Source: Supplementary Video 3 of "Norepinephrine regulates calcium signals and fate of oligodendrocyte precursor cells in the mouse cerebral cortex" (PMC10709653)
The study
The authors use two-photon microscopy through a cranial window in the somatosensory (S1) cortex of awake, head-fixed adult mice that can move a floating cage (Mobile HomeCage), to study calcium signals in cells of the oligodendrocyte lineage at different stages.

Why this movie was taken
It is an example of a premyelinating oligodendrocyte (pmOL), a stage between precursor and mature oligodendrocyte, in an NG2-GC6f;tdT mouse. The text cites it for the subclass pmOL1; the caption says only pmOL. Top left: cytosolic calcium sensor GCaMP6f, pseudocoloured (brighter when calcium rises). Top right: active calcium regions found by software (green), over a static average image of the tdTomato cell label (grey); "# CaM" is the number active at that time. Bottom: the mouse's path in the round cage (left), its speed in mm/s (centre), and # CaM over time (right). Acquired at 5.1 frames/s; printed clock 0 to about 575 s. Scale bar 10 µm.

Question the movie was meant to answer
When and where do calcium signals occur in this cell, and how, if at all, do they relate to the mouse's movement?

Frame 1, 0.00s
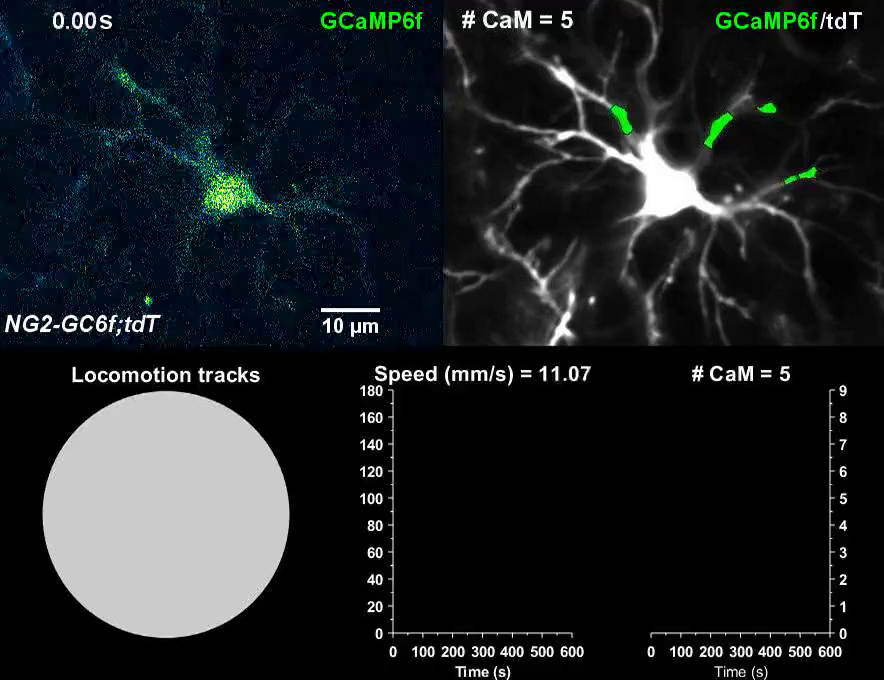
The cell is a premyelinating oligodendrocyte, which has left the precursor stage and probes cortical axons with many fine processes before it either myelinates or dies. Static tdTomato shows a compact soma with branching processes radiating into the neuropil. GCaMP6f reports cytosolic calcium, which in oligodendrocyte-lineage cells can rise through release from internal stores, downstream of G-protein-coupled receptors, or through entry across the membrane. Thin processes hold little cytosol, so calcium can rise in one stretch without involving the rest of the cell. In precursors, norepinephrine released during locomotion and arousal drives calcium signals; the recording asks whether this later-stage cell still follows the animal's behaviour or signals on its own.

At the start, calcium activity is local and confined to processes: five active regions are counted, lying on a proximal segment close to the soma and along two other branches, while the soma is not marked active. GCaMP6f is nonetheless brightest in the soma, probably because its larger volume holds more sensor, so this need not mean a somatic calcium rise. The mouse is moving slowly, at 11 mm/s, with no path drawn yet. With no earlier baseline, these signals cannot be tied to movement.

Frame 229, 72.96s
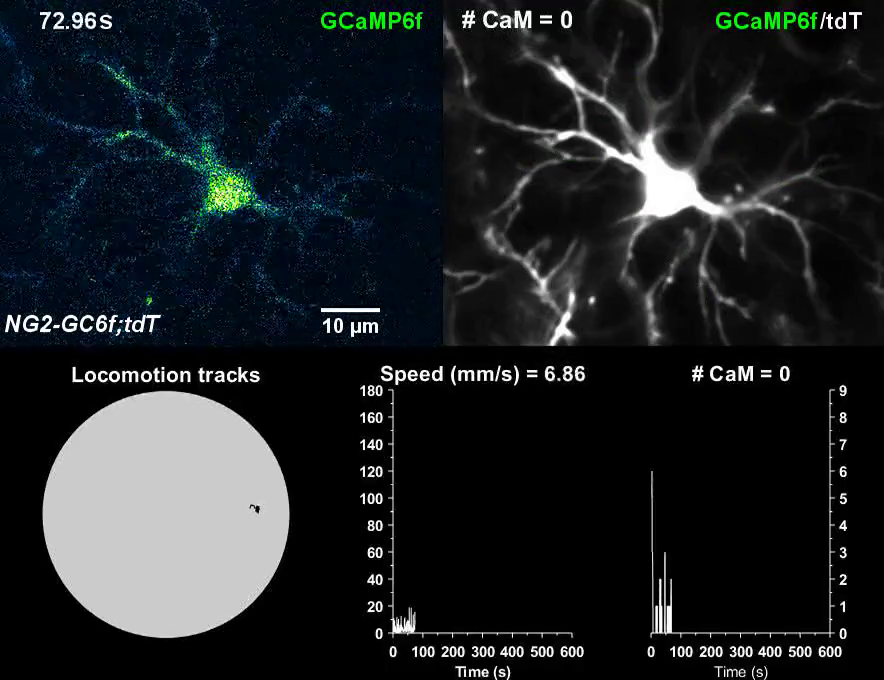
The cell keeps signalling while the mouse is almost at rest, so locomotion is not needed to trigger these calcium events. The opening cluster peaks at six active regions at about 1 s, when a region beside the soma joins in, and is gone within 5 s. After that the count rises only briefly to one to three regions, in several bouts separated by silence, and it is back at zero at 73 s. A typical region stays active for only about 2 s. Some sites recur: the outer part of one branch from the opening cluster is active again near 14 and 45 s, and four other sites also fire twice. This fits local microdomains, some at preferred spots, each probably opened by local calcium entry or store release and then cleared by pumps, rather than a wave through the cell. The movie cannot identify the source.

The mouse's path stays within one small patch and its speed below about 20 mm/s, so the 11 mm/s I called slow movement is better read as postural shifts or tracking jitter. The opening cluster may partly reflect the start of imaging. The soma stays bright even at a count of zero, supporting the view that this is resting sensor signal. A response to real running remains untested.

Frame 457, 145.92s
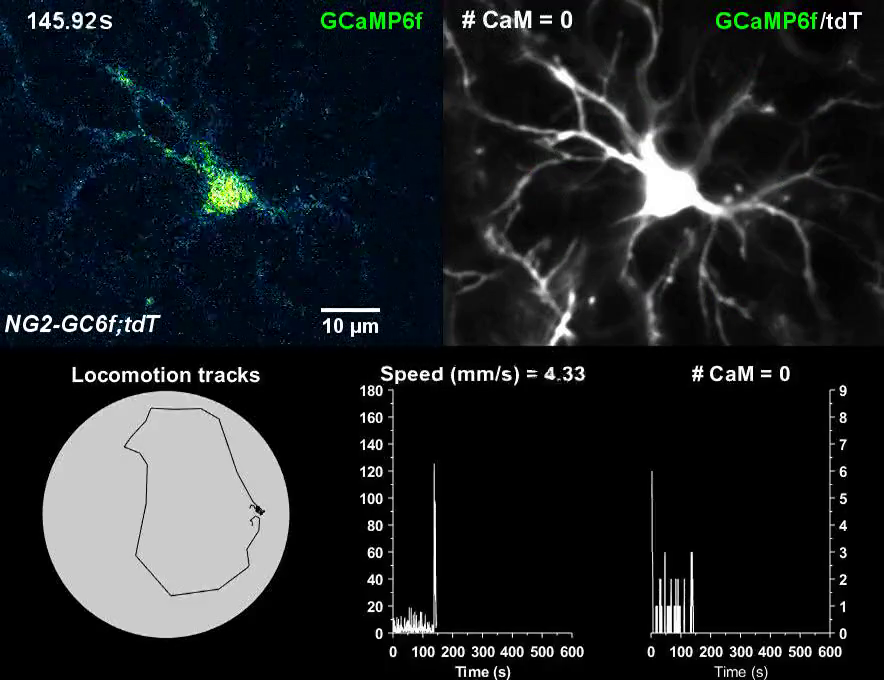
The cell becomes active on several branches just before and as the mouse makes its first real run, but calcium stays in local process domains rather than rising cell-wide. After about 20 s of silence, one region appears at 133.4 s and three are active at 135.4 s, while the mouse is still moving at under 2 mm/s. The animal then sets off at about 138 s, peaking near 125 mm/s in a single loop of the cage. Three regions are active again at 138.2 s, only one remains while it runs at 140 to 142 s, and none from 143 s. In all, at least six sites on well-separated branches take part within about 9 s. The first part of this cluster precedes movement, so brain motion does not explain it; rising arousal before the run could, but chance overlap remains possible after a single run.

Before the run, scattered signals continued until about 112 s, among them a distal stretch of one process at 97 s. Some active sites are new and others repeat, including the branch first to light up at 133 s, which was also active at the start. Such repeated local sites support separate calcium domains, probably set by each process's own surroundings.

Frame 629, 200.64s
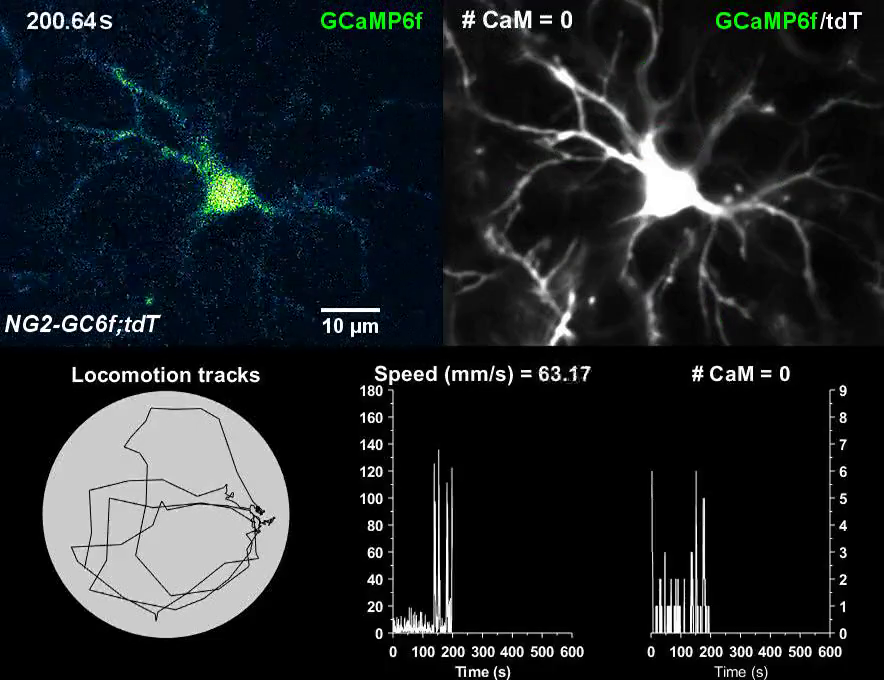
The cell's calcium activity now clusters around the start of movement, though it does not follow speed. The mouse runs three more times, starting at about 152, 180 and 199 s. At the first, four regions on separate branches are active at 151.7 s as speed passes 20 mm/s and the count peaks at six, then falls to zero by 155.5 s while the mouse still runs at 88 mm/s. At the second, activity builds while the animal is still: a peripheral process lights up at 172.8 s, three to four regions on different branches follow at 176 to 178 s, and five are active at 180.5 s as running begins; only one remains at 182.4 s at 111 mm/s. This lead of several seconds rules out running itself, or brain motion caused by it, as the trigger for that cluster. In other work noradrenergic axons in cortex become active just before walking, and whisking can start seconds earlier (PMC10238096), so a brief arousal signal is plausible.

The coupling varies: before the latest run a single region is active at about 195 s, and the count is zero as the mouse runs. Perhaps the cell has become less responsive, or some overlap is chance. After the second run, near 188 s, a larger domain appears at the base of the processes where they join the soma. The soma itself shows no matching rise.

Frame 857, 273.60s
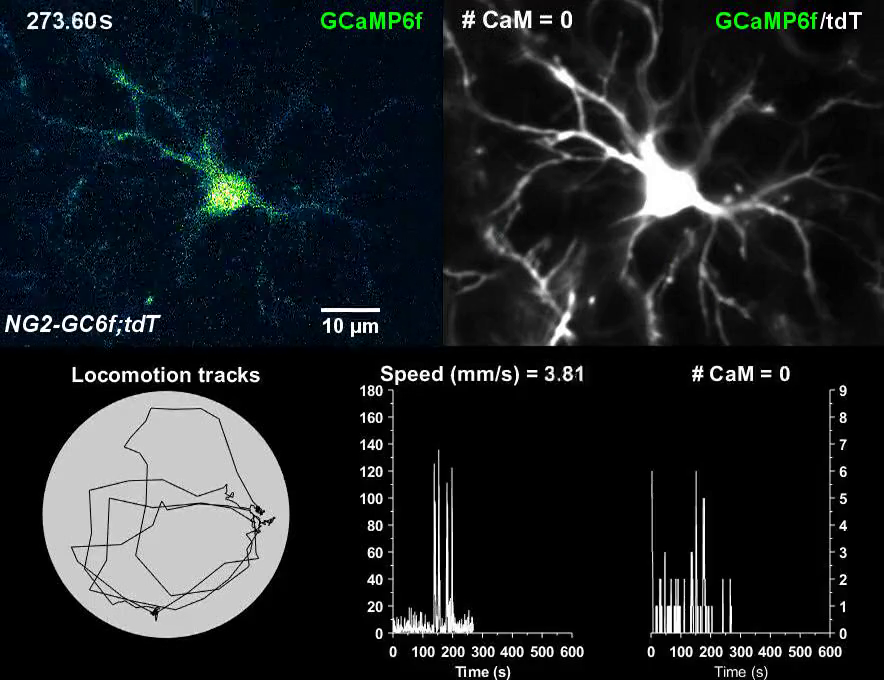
The cell turns nearly silent once the animal settles. After the last run ends near 204 s the mouse stays below about 20 mm/s at a new spot near the cage edge. The count shows a single region at 206 s, on a process active once before, then two regions at 244 s and two at 269 s, followed by one more near 272 s. Each event lasts only a few seconds. Nothing approaches the five or six regions seen around the earlier runs, which is consistent with a link to movement onset, and no large delayed response follows the run at 200 s.

Rest alone does not explain the quiet, because the same cell had some region active for about a quarter of the time at rest before the first run, against less than a tenth now. Arousal may now be lower, or receptors or calcium stores may be less responsive after the earlier activity. Photobleaching is a weak explanation, since process GCaMP6f has barely dimmed and the soma is, if anything, slightly brighter than at the start. The late events lie on separate processes, two of them at sites that were active earlier, so local signalling continues without running.

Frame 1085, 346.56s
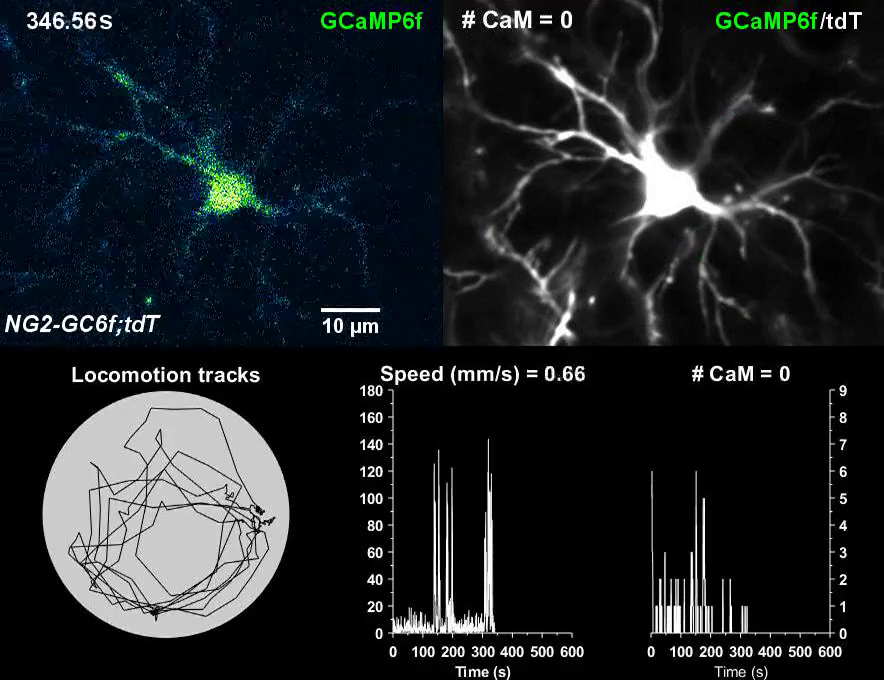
The cell signals only weakly through the longest bout of running so far, and the few events it makes fall mostly before movement rather than during it. After about 37 s of silence, one domain on the distal part of a single process appears at 310.1 s, when the mouse is still at 1 mm/s, and lasts until 312.0 s as it starts to run. The animal pauses at about 319 s; another single region is active then, a second or two before it runs again. A third appears close to the soma at 326 s, at 83 mm/s. The mouse makes several laps until 337 s, peaking near 144 mm/s, yet the count never exceeds one region and stays at zero for the rest of the run and the rest that follows.

Sustained running is therefore not what drives this cell. A single region just before movement fits a brief arousal signal like the one suggested before the earlier runs, now much smaller, but a spontaneous local event fits too. In precursors, norepinephrine acts through α1-adrenergic receptors; this cell may have lost much of that coupling as it matured, or its response may have faded with repetition. Brain motion in depth could hide weak process events, although the soma stays bright.

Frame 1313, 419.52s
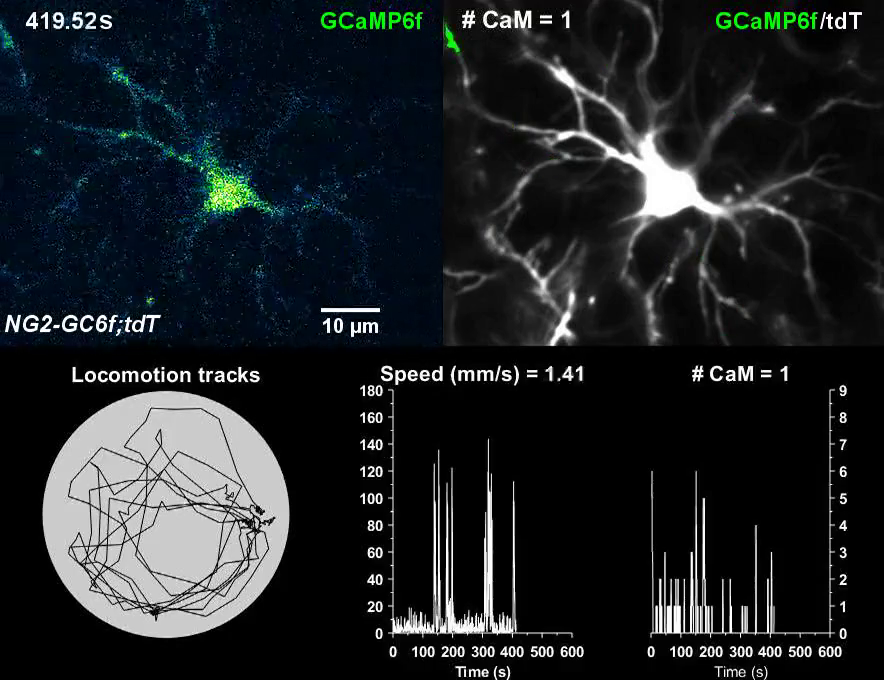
The cell can still make a larger event while the mouse is nearly still, but it is confined to one process. At 357 s four neighbouring regions light up together at 1 mm/s, about 20 s after the last run. They lie end to end along roughly 11 µm of a single peripheral process, where GCaMP6f brightens, so the count of four probably reflects one stretch of membrane or store acting together rather than several branches being recruited, as happened around the early runs. The event lasts only about 2 s. It argues against a general loss of responsiveness or sensor signal; unseen arousal or spontaneous activity could have caused it. Two distant regions are then active at about 398 s, also at rest.

A short run starts at 409 s and peaks near 112 mm/s. One region is active within the first second and three by 409.9 s, again side by side along about 6 µm of one process; activity is gone by 412.8 s while the mouse still runs at 66 mm/s. Onset, rather than running itself, again marks the signal, though motion in depth remains possible. With the mouse still again, one domain is active at 419.52 s at the field edge, in a process that appears continuous with the one active at 357 s and so probably belongs to this cell. The soma shows no matching rise.

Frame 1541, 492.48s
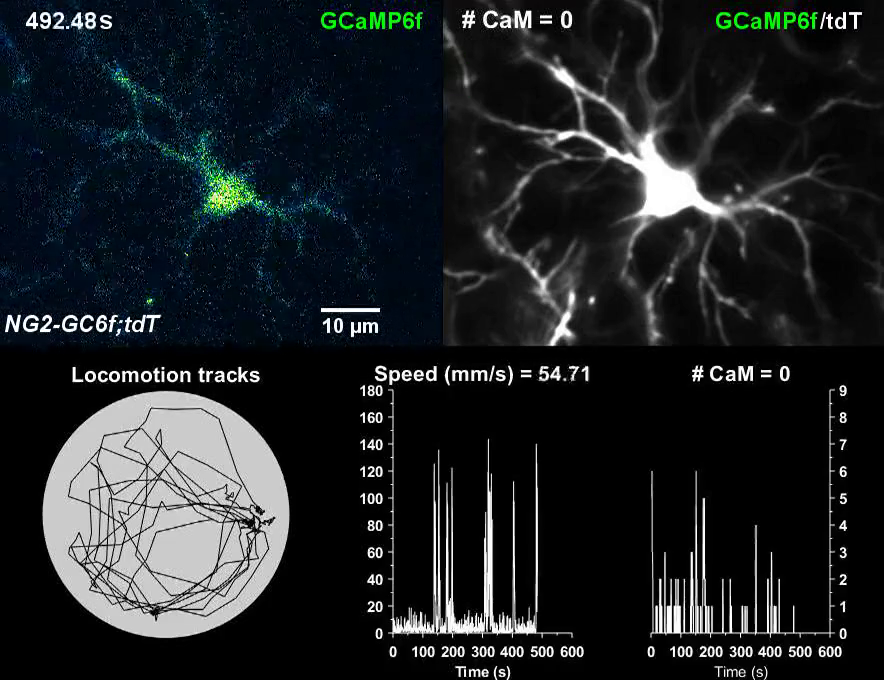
The cell remains mostly silent, and another fast run brings only a single active region, which comes just before the mouse moves. With the animal at rest, the field-edge domain fades after 421 s, one distal site is active at 425 to 426 s, and two adjoining regions on one branch light up briefly at 437 s. No activity follows for about 48 s. Then, at 485.8 to 486.7 s, a region on the long peripheral process becomes active while the mouse moves at less than 1 mm/s. Running begins at 487.7 s and peaks near 140 mm/s; the count is zero from then on and still zero at 492.48 s, with the animal moving at 55 mm/s.

The same site was the first to light up before the run at 180 s, and it was also active at rest at 357 s, so it is no pure predictor of movement. Its timing, after so long a silence, fits a small arousal-linked signal before running, though one region could also be spontaneous. A run of similar speed near 155 s came with six regions, so running speed does not set the response; receptor or store state, or the arousal behind each run, could. Somatic GCaMP6f is not visibly brighter, so there is no sign of a cell-wide rise.

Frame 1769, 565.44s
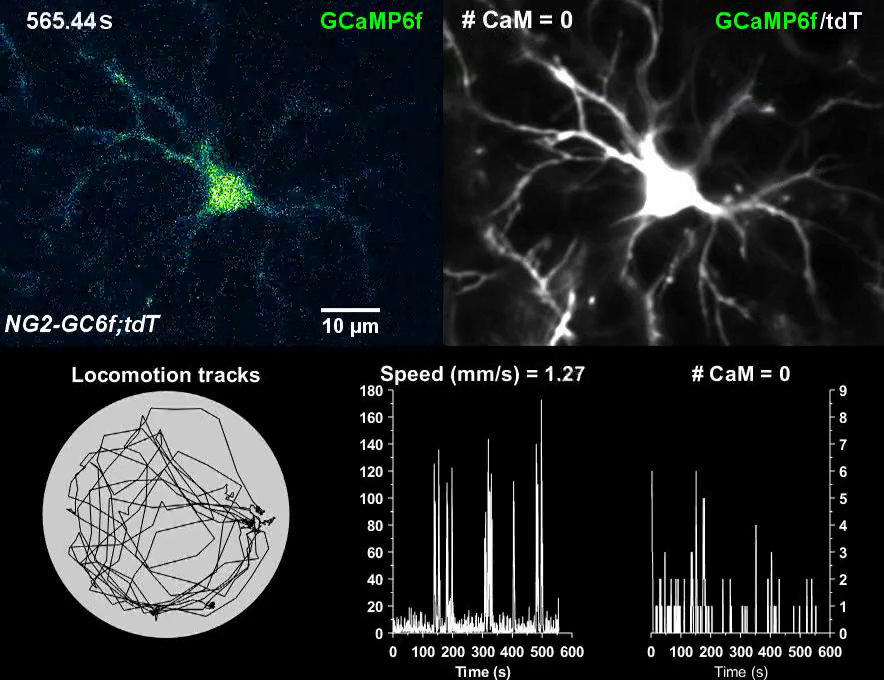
The cell gives no burst during the fastest run of the recording, only one active region near its start, then resumes small local signals once the mouse is still. The animal sets off again at about 505 s, reaching roughly 172 mm/s within a second. No region is active at 505.0 s, but one, on a distal stretch of a process, is active at 505.9 to 506.9 s, and none for the rest of the run. Here the signal accompanies or slightly follows onset instead of leading it, so motion in depth cannot be excluded.

With the mouse at rest, up to two regions are active at 530 to 532 s, two adjoining regions on one branch at 547 to 548 s, and one at about 561 s, a couple of seconds before a minor movement of about 26 mm/s. The first of these includes the branch active before the long run at 312 s, and the second the branch active at the start of the recording, so the cell returns to preferred sites. These events, 20 s or more after the run, match its resting signals in size, so spontaneous microdomains are the simplest reading.

Somatic GCaMP6f stays bright without an evident rise. Across nine minutes this cell has signalled mainly in small, brief process domains, often near the start of a run but with widely varying strength; neither norepinephrine nor its receptors were tested here.

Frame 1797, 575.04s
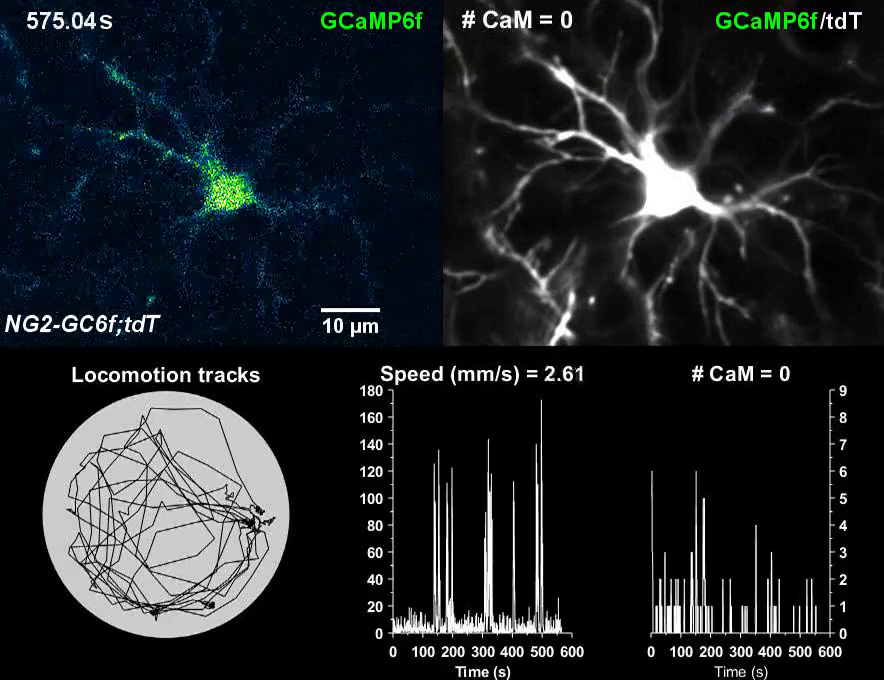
The cell is quiet as the recording ends: no active region is counted in the frames from 565 to 575 s, while the mouse rests below about 5 mm/s. Somatic GCaMP6f stays bright and the processes only flicker faintly, so neither the soma nor a branch shows a clear calcium rise. The small 26 mm/s movement just before this interval is not followed by a delayed burst here. Pauses this long also occurred at rest earlier, so the silence fits the gaps between sparse, local microdomains and need not mean a change of state.

Over the whole movie, signalling in this cell did not require running, and sustained running did not keep it going. Yet nearly every run began with at least one active region within a couple of seconds of its start, and before the first two run-onset clusters, near 135 and 177 s, activity built up on several branches while the mouse was still. That timing favours a brief, weak arousal-linked signal at run onset that shrank over the session, on top of spontaneous local events. One cell and eight runs leave chance possible, and whether adrenergic coupling weakens with maturation remains a guess, to be tested across many cells and with receptor blockade.

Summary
This premyelinating oligodendrocyte signalled through calcium rises confined to stretches of its processes, most lasting about 2 s. Each was probably started by local calcium entry or store release and ended by pumps; the movie cannot show which. Five regions on several branches were active at 0 s and six at 1 s, all gone within 5 s. Until about 112 s, with the mouse near rest, scattered events of one to three regions recurred. Around the first three run starts, near 138, 152 and 180 s, three, six and five regions became active on well-separated branches; before the first and third, activity built up for 5 to 8 s while the mouse was still. Each cluster faded within seconds while running continued or ended. Later run starts, near 312, 409, 488 and 505 s, came with one, three, one and one regions. The long bout from 312 to 337 s never brought more than one region, while four adjoining regions on a single process lit up at rest at 357 s. The recording ended quiet from 565 to 575 s. The soma stayed bright without a cell-wide calcium event; one domain near 188 s lay where processes join it.

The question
Largely answered for this one cell. Calcium rises occur in local process domains, as irregular, brief events that are denser early than late. Running was not necessary, given the resting activity before 112 s and the event at 357 s, and sustained running did not maintain signalling, with counts of zero at 155.5, 322.6, 335.0 and 492.5 s. Activity was nevertheless linked to the start of movement: seven of eight run starts had an active region within 2 s, against about three expected if the run times are shifted at random. The number of regions did not follow speed. Because several events preceded movement, brain motion cannot explain them all, and arousal before running is a plausible cause: in mouse cortex, noradrenergic axons become active just before walking (PMC10238096). The link is modest. A precursor recorded in the same study (Supplementary Video 1) reached about 35 active regions around running, against at most six here. Norepinephrine was not measured or blocked, and eight runs in one cell leave chance possible.

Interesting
First, resting events become sparser: some region was active in about 27% of sampled times at rest before the first run, but in about 7% between 205 and 309 s. Run-onset events also shrink. Arousal may have fallen or receptors and stores become less responsive; bleaching is unlikely to be the main cause, since process GCaMP6f dims by only about 3%. The change is fairly clear, its cause uncertain. Longer recordings with pupil and whisker tracking would help.

Second, the cell reuses certain sites, and its multi-region events take two forms. Of about 39 sites, 17 were active more than once, and two neighbours on one branch fired six times each. The clusters near 138, 152 and 180 s spread over 30 to 70 µm of branches, as a shared signal such as norepinephrine might do, whereas those at 357 and 410 s occupied 6 to 11 µm of a single process, as a local input or spreading store release might. My confidence in this contrast is moderate. Comparing distances against shuffled data, with axonal or astrocytic calcium imaged too, would test it.

Third, a spot along one long process stays brighter in GCaMP6f than its surroundings in the frames from 0 to 575 s. It could hold raised resting calcium or simply more cytosol and sensor; I favour the latter, since the static tdTomato is also strong there. A GCaMP6f-to-tdTomato ratio or calcium lifetime imaging could distinguish them.

